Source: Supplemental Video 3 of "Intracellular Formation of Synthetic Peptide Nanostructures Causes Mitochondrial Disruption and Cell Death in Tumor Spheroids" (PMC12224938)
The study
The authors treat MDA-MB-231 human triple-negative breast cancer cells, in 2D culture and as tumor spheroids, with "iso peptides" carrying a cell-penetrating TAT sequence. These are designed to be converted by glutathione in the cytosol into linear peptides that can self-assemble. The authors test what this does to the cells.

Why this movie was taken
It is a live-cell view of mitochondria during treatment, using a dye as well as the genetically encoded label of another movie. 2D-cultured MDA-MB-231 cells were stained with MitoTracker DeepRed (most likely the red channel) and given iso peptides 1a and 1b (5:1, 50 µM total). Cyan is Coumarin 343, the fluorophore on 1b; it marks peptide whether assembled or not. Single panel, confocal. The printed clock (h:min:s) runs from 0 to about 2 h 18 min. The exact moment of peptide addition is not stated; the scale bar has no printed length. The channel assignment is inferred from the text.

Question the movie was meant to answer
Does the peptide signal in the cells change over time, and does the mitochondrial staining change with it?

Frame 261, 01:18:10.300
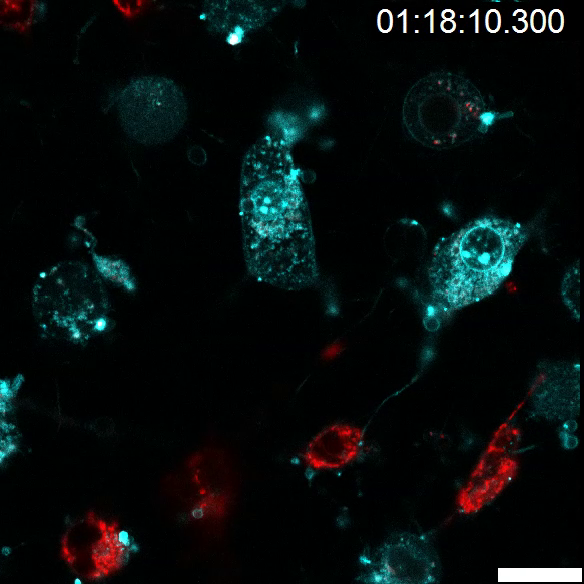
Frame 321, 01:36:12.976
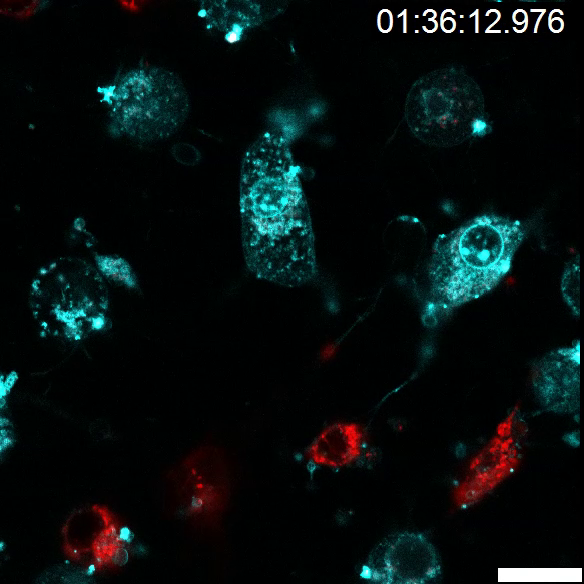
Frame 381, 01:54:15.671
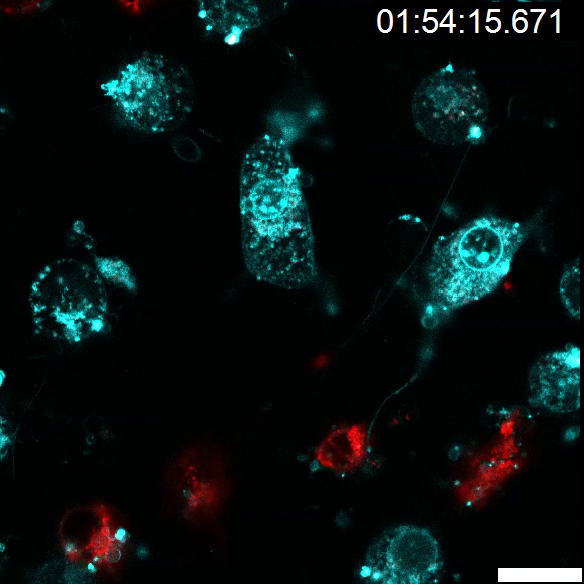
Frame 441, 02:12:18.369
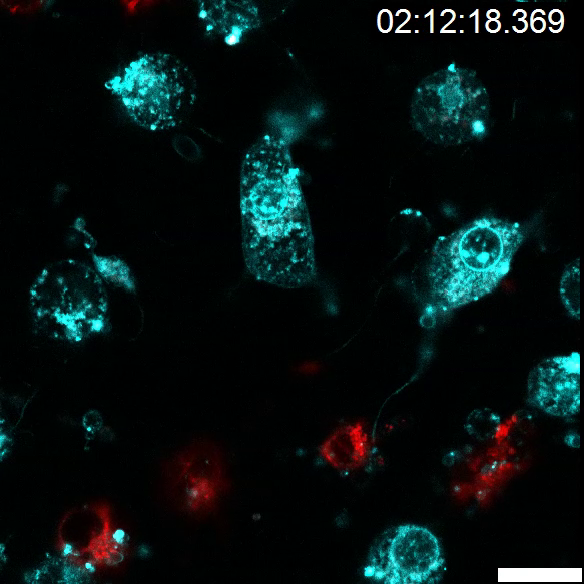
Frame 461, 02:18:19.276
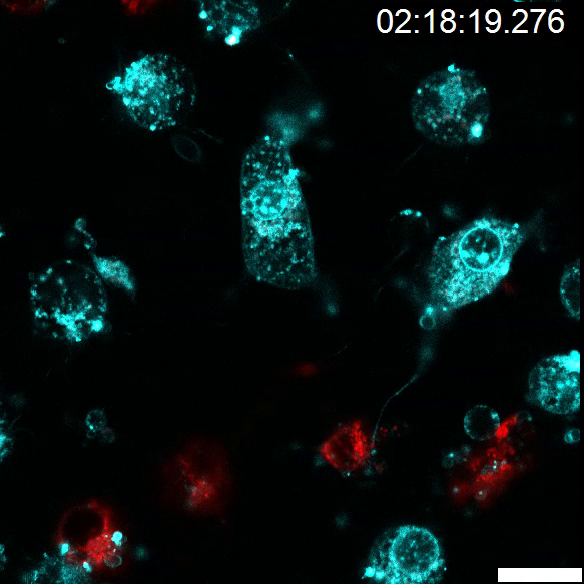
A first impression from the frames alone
Early-failing cells look immobilised, as if internally fixed, whereas later-failing cells round and keep rearranging. Seen: after about frame 211 the round-nucleus cell keeps nearly the same dot pattern above its nucleus, the same straight side and the same outline to the end. The oval-nucleus cell also keeps its shape and nuclear spots. In contrast, granules in the rounded Y-shaped cell change positions between sampled frames and the upper-left cell's granules regroup. Inference: peptide that entered early may have formed a network that gels the cytoplasm and holds the cell spread, which would fit the intended assembly. Ordinary death with strong adhesion, or loss of ATP (rigor-like actomyosin), could also freeze a cell.

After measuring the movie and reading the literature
Two of seven poisoned cells freeze in place
In cells treated with a peptide designed to assemble inside them, the two of seven measured cells that lost their mitochondrial dye most completely first then stopped nearly all visible internal movement while keeping a spread outline, whereas five others kept moving or drifting for longer; whether a peptide gel or ordinary cell death did this was not tested.

What caused the freezing was not tested, and these movies cannot test it: they hold no inert tracer, FRAP, filmed non-assembling peptide or energy-depletion control.

What is seen is solid but small. Of seven measured cells that lose the mitochondrial dye, two, the round-nucleus and oval-nucleus cells, stay spread and become static. After removing repeated frames and stage jitter, their peptide texture correlates 0.93-0.94 with itself over 29 min; the left cell gives 0.80 and the other four 0.17-0.50. After 37 min, 84% of their spots are in place, against 47% in the left cell and 8-16% in the other four. Overlays show it directly. Artificial dimming does not remove it.

These two also lose the dye almost completely first, by about 26-31 min, against 47-72 min in the other five. Half-loss gives a less clean order: the bottom cell and, by one measure, the upper-left cell pass it before the round cell.

The contrast is one of degree. Four of the five later cells become much stiller near the end, the Y-shaped cell does not. Cells that keep their dye are slow too, 0.57-0.59 over 29 min. Rotation explains part of the late-cell motion, and rolling out of plane cannot be excluded.

The other movies support arrest, not the contrast. In Movie 1 two of three cells become static, one of them dim and round, and so does an extracellular patch. In Movie 2 a bright body becomes static, but the rounded cell's signal is too weak to compare. Movie 4 is an overlapping neighbouring field without coumarin.

The likeliest account is that a failing cell loses active movement, and one that fails while attached keeps its outline. A peptide gel remains possible, since peptide is present before arrest and the two frozen cells are brightest from 60 min. But at 40 min the left and bottom cells held as much coumarin as the two that froze, and did not freeze. Whether arrest precedes the late peptide rise depends on the threshold in the round cell: 42 min at 0.8, 57.5 at 0.9, rise at 60.

The paper describes rounding and actin loss; its figures of this experiment stop at 30 min and no motion measurement was found. Arrest on energy loss (PMC4850707) and shape held by an artificial internal gel (PMC6401164) are known. What is new is a description of two cells, not a mechanism.

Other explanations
Peptide network gels the cytoplasm, about 18% (untested). For: spots in cytoplasm and nucleus are fixed to about half a pixel; coumarin is already 32-38 in both cells at 40 min, so a gel before the late rise is possible, and from 60 min they are brightest (45 and 59 against 17-30); phalloidin is absent where coumarin is highest (Fig. 4). Against: at 40 min left (34.7) and bottom (30.5) hold as much coumarin as round (32.5) and oval (38.2) yet do not freeze; right-middle ends as bright as round (77.8, 77.3) but is still mobile over 29 min; a dim round cell in Movie 1 becomes static; coumarin does not tell assembled from free peptide.
Cationic TAT peptide or death-related coagulation crosslinking cell contents without fibres, about 12% (untested). For: nuclear rim and nucleolus-like label. Against: nothing specific.
Solidification of an energy-starved or acidified cytoplasm: included in the 62%; known in yeast (PMC4850707), not tested here.
Measurement contributors, not exclusive: in-plane rotation raises Y 20-min correlation only 0.33 to 0.41 and 0.28 to 0.35, bottom 0.33 to 0.41, upper-left 0.76 to 0.85, oval not at all (0.97, 0.96). Out-of-plane rolling cannot be tested in one plane.
Repeated frames, drift, dimness or saturation (whole-cell 1-4% in the frozen cells) as the cause of stillness: under 3%.

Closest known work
Nearest, opened in passages: PMC4850707, energy depletion or acidification arrests organelles and tracers and stiffens the cytoplasm. Same: arrest with no added assembler. Differs: yeast and other dormant cells, protective, tracers and mechanics measured.
PMC6401164 (opened in passages): a photo-crosslinked polymer gel inside cells preserves their morphology and raises stiffness. Same: internal gel holds a cell's shape. Differs: deliberate PEG-diacrylate gel, not peptide.
PMC12811659 (opened by keyword): glutathione-cleaved TAT isopeptide giving ordered or disordered assemblies in A549 cells, imaged at 4 h; no FRAP, viscosity, stiffness or rounding passage was returned; not read in full.
PMC12224938 (source, opened): same cells and movie, no measure of internal motion.
PMC8185068: search result only, not opened.
Left as new: only the observation that 2 of 7 cells in this treatment become static while spread; no new mechanism is shown.

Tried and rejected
Stillness from repeated frames, jitter or dimness: rejected. In-plane rotation as the whole explanation of motion in Y: rejected; it explains part. Clean early-freeze versus late-never-freeze split: rejected; late cells settle. Half-loss as a clean failure clock: rejected; bottom and upper-left conflict, so near-complete loss is used. Coumarin level as sufficient cause: not supported. Firm claim that arrest precedes the coumarin rise: withdrawn for the round cell, as it depends on threshold. Movie 4 as a flipped copy: rejected (the first test in a check was contaminated by the printed clock and bar). Movie 1 lower-right ROI ran off the image and was discarded.

